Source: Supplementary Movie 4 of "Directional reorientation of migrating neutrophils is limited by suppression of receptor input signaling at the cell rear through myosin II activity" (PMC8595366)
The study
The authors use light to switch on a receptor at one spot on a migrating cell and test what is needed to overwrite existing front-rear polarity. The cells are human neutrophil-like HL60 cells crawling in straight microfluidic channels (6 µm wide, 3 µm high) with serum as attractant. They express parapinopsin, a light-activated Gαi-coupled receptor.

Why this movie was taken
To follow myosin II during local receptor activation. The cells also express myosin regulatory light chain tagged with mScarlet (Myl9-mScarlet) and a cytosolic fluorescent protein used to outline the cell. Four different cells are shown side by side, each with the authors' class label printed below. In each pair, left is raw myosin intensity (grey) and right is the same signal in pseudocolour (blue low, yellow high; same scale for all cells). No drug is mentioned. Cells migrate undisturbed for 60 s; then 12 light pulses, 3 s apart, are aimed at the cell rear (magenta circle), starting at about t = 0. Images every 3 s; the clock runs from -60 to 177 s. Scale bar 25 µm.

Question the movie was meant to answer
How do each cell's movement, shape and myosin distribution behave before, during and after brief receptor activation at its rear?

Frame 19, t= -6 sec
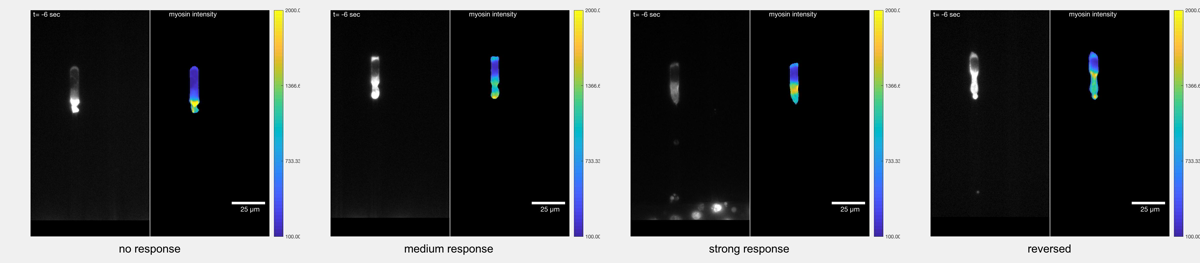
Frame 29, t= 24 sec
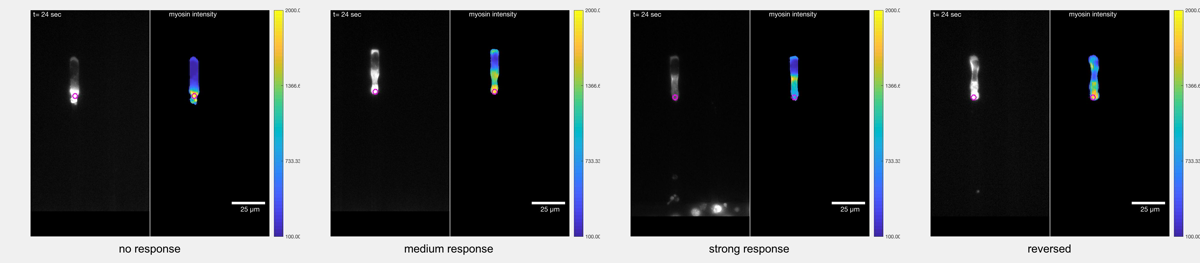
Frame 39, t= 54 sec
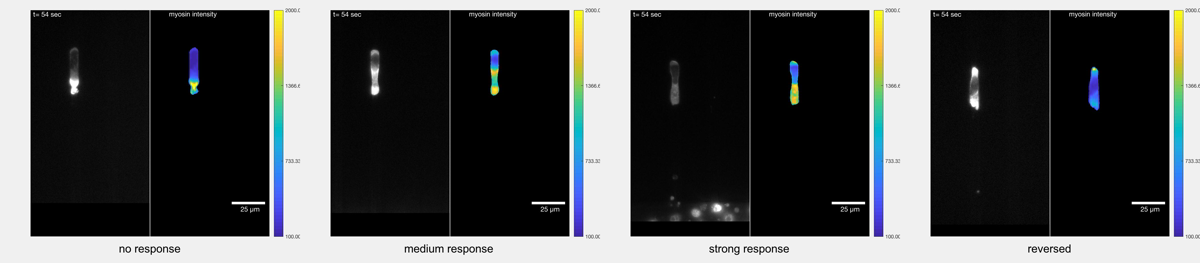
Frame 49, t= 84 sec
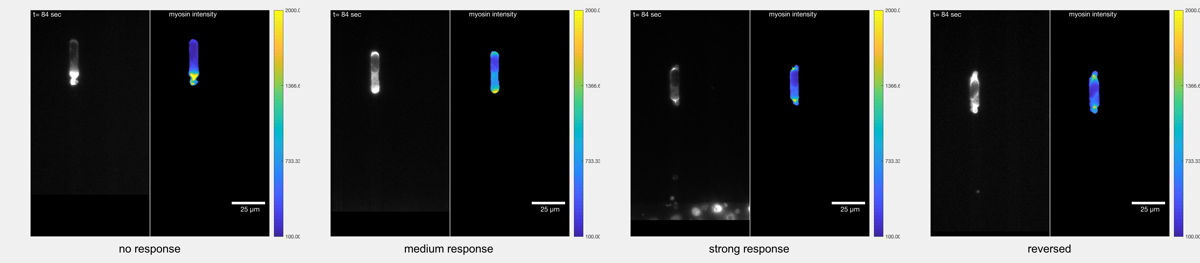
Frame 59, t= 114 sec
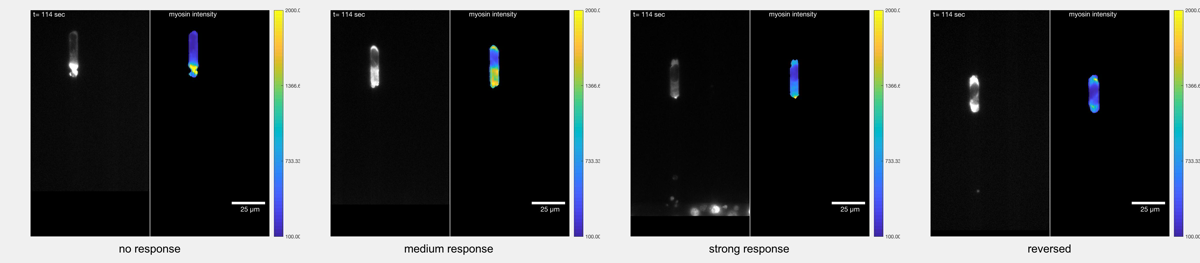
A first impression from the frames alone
The cell backs up with a myosin-rich leading end, before the new tail has filled with myosin. Seen: the stimulated rear broadens and moves back toward the entrance while its tip keeps Myl9. The old front starts withdrawing during the pulses, but Myl9 climbs there mainly from about 36 s. The middle of the cell empties. A simple swap would clear myosin from the old rear first and then protrude. Inference: local Gαi input may weaken or uncouple myosin at the rear without removing it, or the front may collapse first and pressure push the old rear outward. Rac at one end raising Rho and myosin light chain at the other is known from other HL-60 work and could build the new tail later.

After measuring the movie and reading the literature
Reversing cell backs up while rear keeps myosin
In the one reversing cell shown, light at the tail is followed by backward movement while the old rear still holds its share of myosin, and the new tail fills some 10 to 30 seconds later; the source paper already plots this pattern as an average of five such cells.

First, what could not be done. The movie lacks the cytosolic channel, so the requested cytosol-divided kymograph is impossible, and nothing here reads myosin activity, Rac, Rho or the nucleus. The claim rests on one reversed cell, supported by the paper's average of five.

A crawling neutrophil carries myosin II at its rear. A simple swap would clear that end before it protrudes. I decoded the colour scale and tracked both ends. Both ends have moved more than 1 um back by 18 s. The old rear quarter holds 1.38 times the cell-mean Myl9 density just before light and again 1.38 at 42 s, when no marker hides it and it has moved 4.9 um. The old front fills later: 20% of its rise comes at 27-42 s, depending on how large a tip is measured. The first reader's order holds.

Several results pull the other way. A filled-in rear value dips to 1.18 at 6 s. Absolute rear signal falls more than twofold by 51 s along with the whole cell, for unknown reasons. The cell slowed from 22.6 to 8.4 um/min before light. The strong-response cell backs up while its rear share falls from 1.4 to 1.07, so keeping rear myosin is seen in 1 of 2 backing myosin cells; late filling of the new tail is seen in 2 of 2.

Is front collapse the trigger? Here the ends move together without lengthening. Across five backing cells in three movies the rear turns first in 3, ties in 2, and the front is first in none. Early protrusion with late myosin relocation is therefore the better reading, but its cause is inferred.

The 'emptying middle' is partly a dark body sliding from the old front through the waist, where the paper marks the nucleus in other cells. The strong cell shows a weaker version. Y27632 reversers on average fit; nocodazole reversers, whose myosin stays in the rear half, do not.

The order is already in the source: Fig. 6c-d plots it for five reversers and the text says myosin lags behind Cdc42. Figs 2, 4, 7 and Supplementary Figs 5 and 6 were also viewed. The nearest other papers opened concern Dictyostelium edge order and HL-60 PI3K control. What remains is a lead, not a finding: whether the nucleus passes the myosin waist during reversal.

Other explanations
1. Front collapse or pressure pushes the old rear out. For: both edges pass 1 um back at 18 s, almost no lengthening (32.2 to 32.8 um), rear widens as front shortens. Against as a rule: front first in 0 of 5 cells, rear first in 3 of 5, ties 2 of 5; the 78 persistent reversers lengthen about 10%. About 20% for this cell.
2. Gai input uncouples or inactivates myosin in place. Compatible; needs phospho-myosin or RhoA readout, not available. About 30%, not exclusive.
3. Rac/Cdc42 at one end raises Rho at the other. Compatible with the delay; needs Rac/Rho sensors with Myl9, not available. About 30%, not exclusive.
4. Artefact. The signal loss from 15 to 51 s and marker filling make absolute and pulse-period rear values unsafe; the unfilled 42 s value and late front rise remain. About 5-10% that the order is false.
5. Spontaneous reversal. This cell slowed before light and so do the 5 myosin-line reversers on average (Fig. 6c); the 11 Cdc42-line reversers hold speed until light (Fig. 4a). About 20% for this cell.

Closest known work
PMC8595366 (source, opened): same cell and same delay, plotted as n=5 average. It does not stress, in passages read, that the new leading end stays myosin-rich.
PMC5863766 (opened, passages): Dictyostelium; attractant starts migration by front protrusion with later rear retraction independent of myosin II polarisation; repellent by rear myosin first. Same question of order; different cell, starting from symmetry.
PMC10553818 (opened, passages): HL-60 optogenetic PI3K, insensitive backs and local Rac inhibition; no myosin localisation in passages read.
PMC8595684, PMC7153896, PMC12113259 (abstracts only, not opened): Cdc42 signal processing; delayed repolarisation on short lanes; RhoA GEF switching between retraction and protrusion.
Left as new: only the untested idea that a dark, nucleus-like body passes the myosin waist during reversal.

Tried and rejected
Dilated marker mask gave false rear dips in all cells; replaced by filling. Scale bars misread; Movie 3 sizes there are invalid, and a check uses 25/33 um per px. The darkest-point tracker jumped between minima; replaced by the dark-zone border, itself jumpy after about 51 s and in the strong cell at 66-72 s. Late no-response and medium front edges are clipped and not used. Single onset time for the new tail rejected: it ranges 27-42 s with region size.

